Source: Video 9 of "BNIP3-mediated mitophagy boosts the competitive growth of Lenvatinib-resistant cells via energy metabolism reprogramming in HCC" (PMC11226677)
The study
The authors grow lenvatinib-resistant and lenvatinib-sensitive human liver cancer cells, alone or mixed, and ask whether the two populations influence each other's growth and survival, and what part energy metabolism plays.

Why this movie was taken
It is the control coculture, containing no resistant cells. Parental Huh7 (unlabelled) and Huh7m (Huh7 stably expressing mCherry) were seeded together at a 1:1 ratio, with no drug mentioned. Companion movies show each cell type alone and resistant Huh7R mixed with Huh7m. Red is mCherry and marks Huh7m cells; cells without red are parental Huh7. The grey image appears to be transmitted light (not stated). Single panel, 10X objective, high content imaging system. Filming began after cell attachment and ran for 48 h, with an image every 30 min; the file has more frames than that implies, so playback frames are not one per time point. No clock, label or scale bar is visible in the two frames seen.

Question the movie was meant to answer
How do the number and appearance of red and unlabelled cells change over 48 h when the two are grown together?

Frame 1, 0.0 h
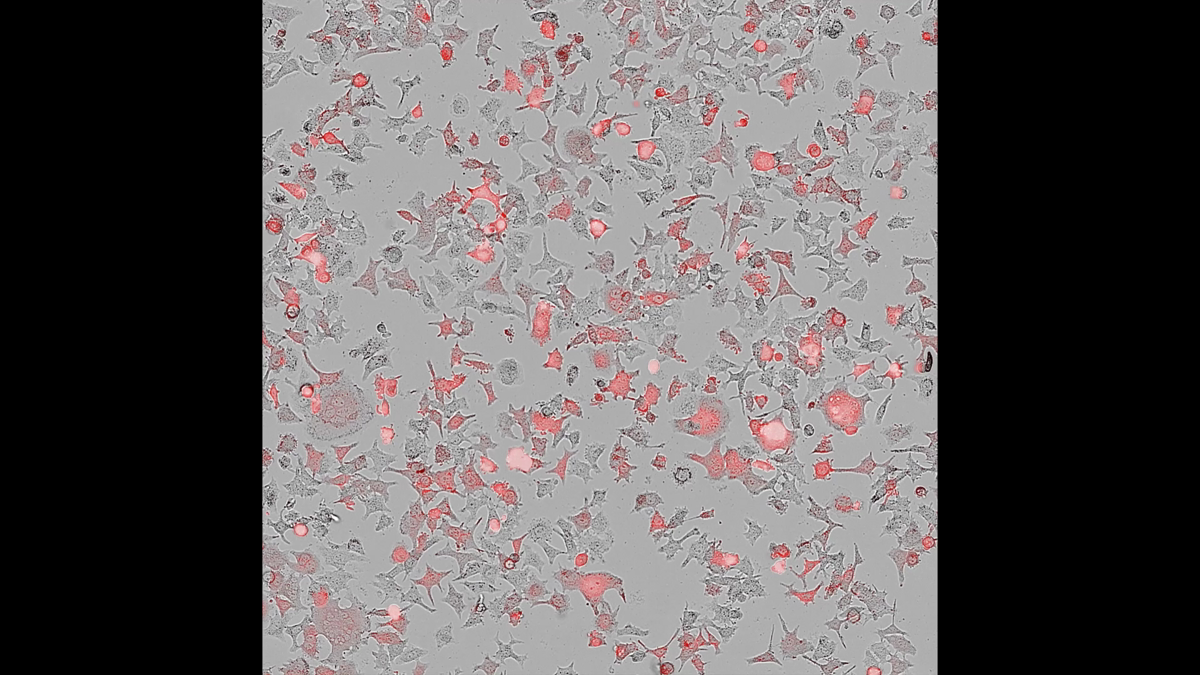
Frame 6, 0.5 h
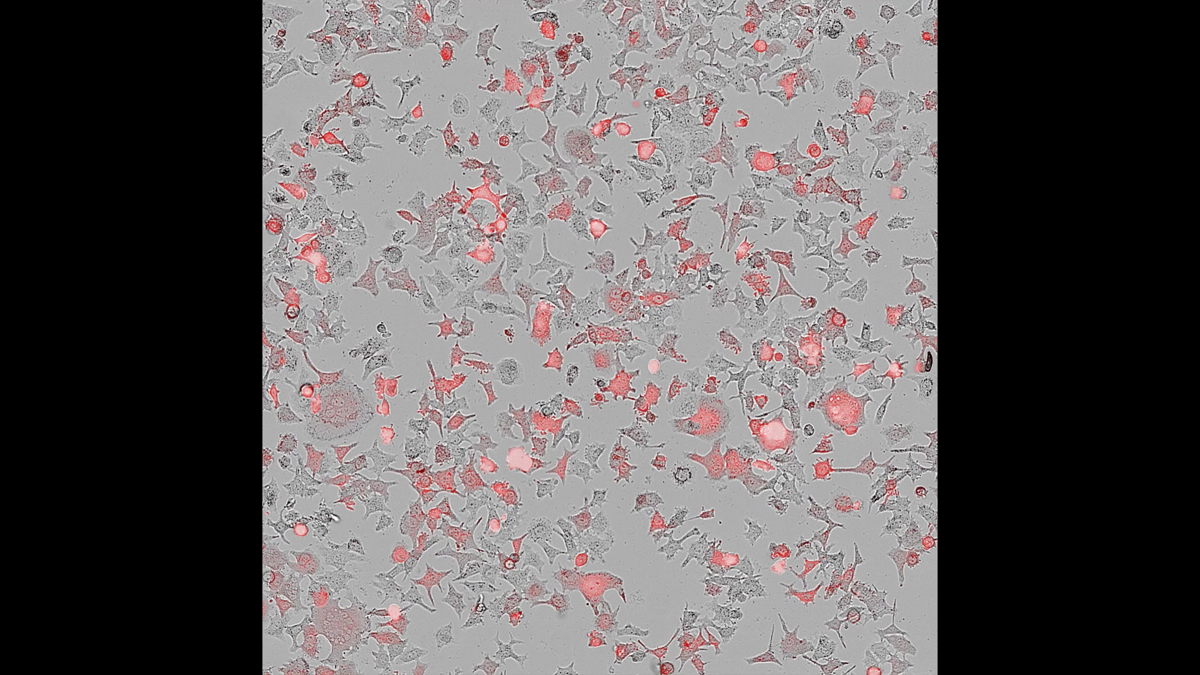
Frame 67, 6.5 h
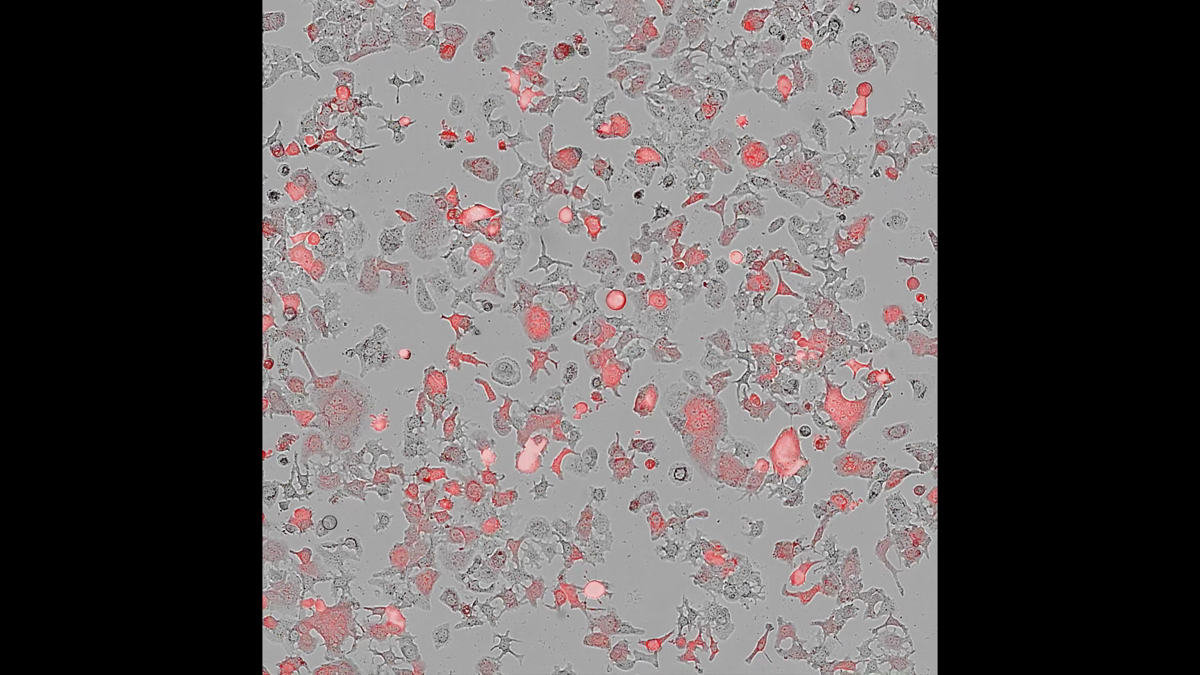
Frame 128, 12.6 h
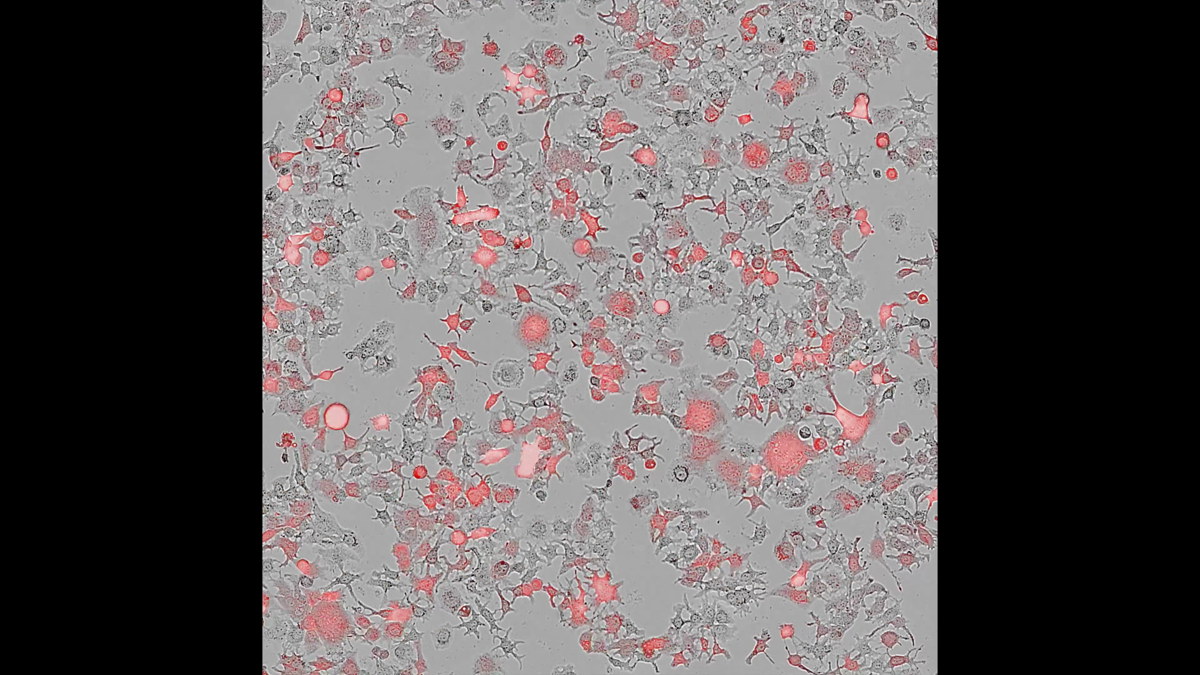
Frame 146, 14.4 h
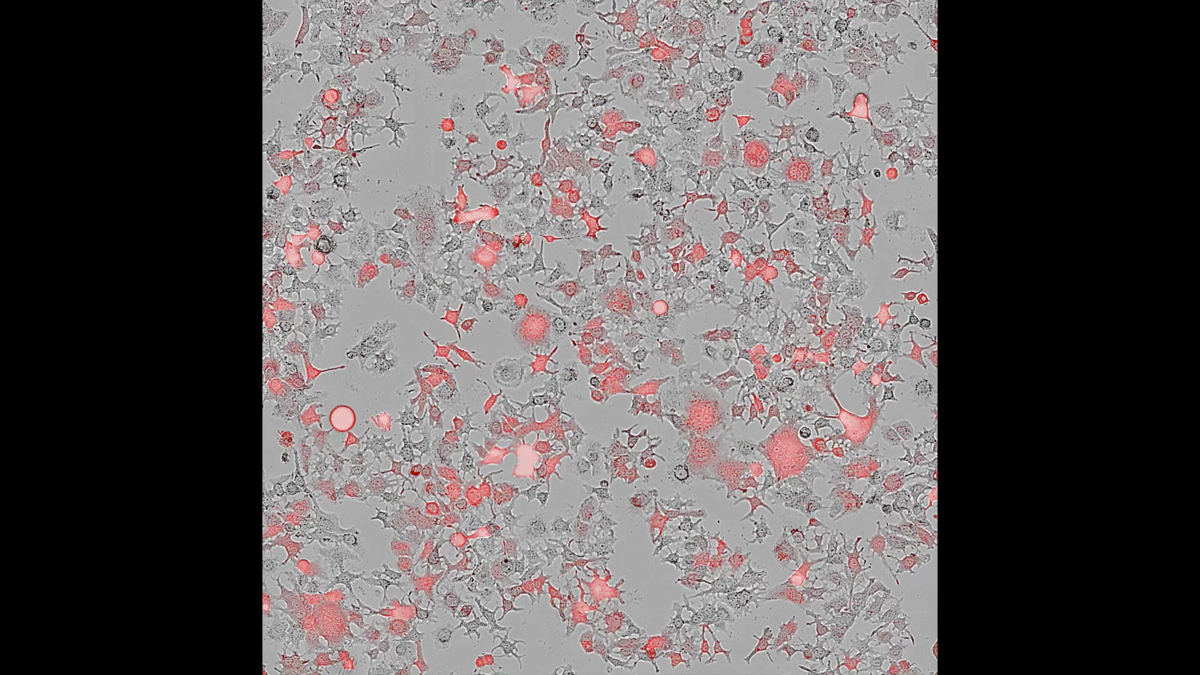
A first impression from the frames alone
A 1:1 mix ends with about the same mCherry-positive share as pure Huh7m. The earlier measurements give a clearly mCherry-positive share of covered area rising from about 23% to 35% here, while only about a third of the covered area passes the same threshold in Huh7m grown alone. A neutral 1:1 mix with the same detectability should give roughly half the pure-culture value. So the control may not be neutral. Possible explanations (inference) are that Huh7m outgrows its parent, that this field is rich in bright giant cells, that expression or exposure differs between dishes, or that parental cells take up mCherry from debris or vesicles. This matters because the movie is the baseline for judging suppression by Huh7R.

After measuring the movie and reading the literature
Matching red shares: recording break and crowding
The half-labelled dish ends with as large a red share as the fully labelled one mostly because the recordings break near 22 h and because the denser mix runs out of empty space first; on either side of the break total red grows about equally in both single dishes, so the movies give no good evidence that labelled cells gain ground.

Do parental Huh7 and mCherry-labelled Huh7m behave as equals when mixed? If labelled cells gained ground, this control would be a poor baseline for suppression by resistant cells.

What counts against my reading comes first. There is one mix movie and one pure movie. A simple brightness correction at the break does not restore the starting balance: the corrected end share ratio is 0.89, and red per covered area still rises from 0.57 to 0.79 of the pure value. The main movie has no net jump itself. No cell counts by genotype can be made.

The endpoint is as first reported: red covers 32.7% of cell area in the mix and 31.2% in pure Huh7m, and the panels look alike in the movie and in Fig 1D.

The time course changes its meaning. For 22 h the mix has 0.57 to 0.61 of the pure share, near the half expected; the first-frame interval is 0.49 to 0.65. Two acquisition steps later it is 0.91. The grey image breaks in 5 of 5 movies. Mean red jumps in 3 of 4 mCherry movies: down about a quarter in pure Huh7m and Video 10, up about 45% in Video 11. The fields are the same, and cover in pure Huh7m rises across the break, so cells were not washed away. Changes of opposite sign in different dishes at nearly the same time are hard to explain by competition. Their cause is untested; cells also look flatter afterwards, so part may be a real response.

Comparing each uninterrupted stretch avoids the break. Mean red rises 1.33-fold in both dishes before it, and 1.38-fold in the mix against 1.43-fold in pure after it; the fold-ratio intervals are 0.87-1.17 and 0.90-1.03. That is what neutrality predicts, though red is intensity and not number. The residual rise in share is, I infer, crowding: the mix goes from 62% to 98% cover, the sparser pure dish from 43% to 91%, so the pure share is diluted more. Large red cells add to it.

The authors' flow cytometry agrees: all five printed values for this mix lie between 49.7% and 51.1% positive, and Huh7m shows no significant difference from Huh7 in colonies, proliferation at 48 h or apoptosis. I did not verify those data. They also show that 99% of Huh7m are positive, so the movie threshold misses many labelled cells.

My verdict is a measurement artefact of break plus area denominator, about 75% likely. It holds for this pair of movies; the practical caution is not to compare red area across 22 h.

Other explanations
1. Huh7m outgrows its parent in the mix, about 10%. For: share in the mix rises 25.8% to 32.7%; jump-corrected share ratio still 0.89 and red per cover 0.57 to 0.79. Against: red fold rise equals pure culture in both segments; printed flow values for this mix are 50.6, 50.6, 49.7, 51.1, 49.7% positive, 5 of 5 panels. Total red is intensity, not number, so this is indirect.
2. Giant bright cells, contributor (about 60% that they add to the end value). Ten largest red objects hold 22% then 49% of red area in the mix, 19% then 39% in pure (touching cells merge); block sd of share in the mix 0.069 to 0.135. Giants are already there when the ratio is 0.6.
3. Parental cells take up mCherry, about 5%. For: faint red in low-texture areas 0 to 1.8; dim-pixel red rises across the break in the mix. Against: blur, spreading and colour subsampling do this too; ratio same at thresholds 8, 15, 25; flow near 50:50.
4. Different expression or exposure from the start, about 20% as a partial factor. Methods state 20 ms for all; frame 1 ratio near a half.
5. Seeding not exactly 1:1, or small field, about 40% as the reason the early ratio is 0.57-0.61 and not 0.50.
6. The break is a real response, such as cells flattening after a medium change: about 30% as part of the break. Cells look flatter after it and cover rises. It would still make shares non-comparable across 22 h.

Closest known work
Nearest opened: PMC11226677 (source). Same mix, reported as neutral by flow cytometry. What is left as new is only a caution: red area in these movies is not comparable across about 22 h.
PMC7301982 (opened in part): labelled sensitive and resistant breast cancer cells, sorted to homogeneous label, proportions by flow cytometry. Same assay type; different cells, drug, two colours, 3D.
PMC11405414 (opened in part): engineered secreted label is taken up by neighbours while nuclear mCherry stays in the producer; bears on the uptake rival only.
PMC10310817 (abstract only): mono- and coculture of sensitive and resistant breast cancer lineages.
PMC5472168, PMC4359755 (abstracts only): temporal background drift and uneven illumination bias quantitative microscopy.

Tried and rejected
Single gain factor per movie as the whole cause: rejected, quantiles change unequally and the corrected share ratio is 0.89. First two cell masks overstated cover (mix frame 1 82-88%) and gave misleading starting shares; replaced after overlay by a mask filling only small holes (62%). A first every-frame run returned nothing and was redone every fifth frame. Per-cell counts not done: late cells overlap and there is no nuclear stain. Positive control for the step test: -0.31, -0.28, +0.37 against sd about 0.015.

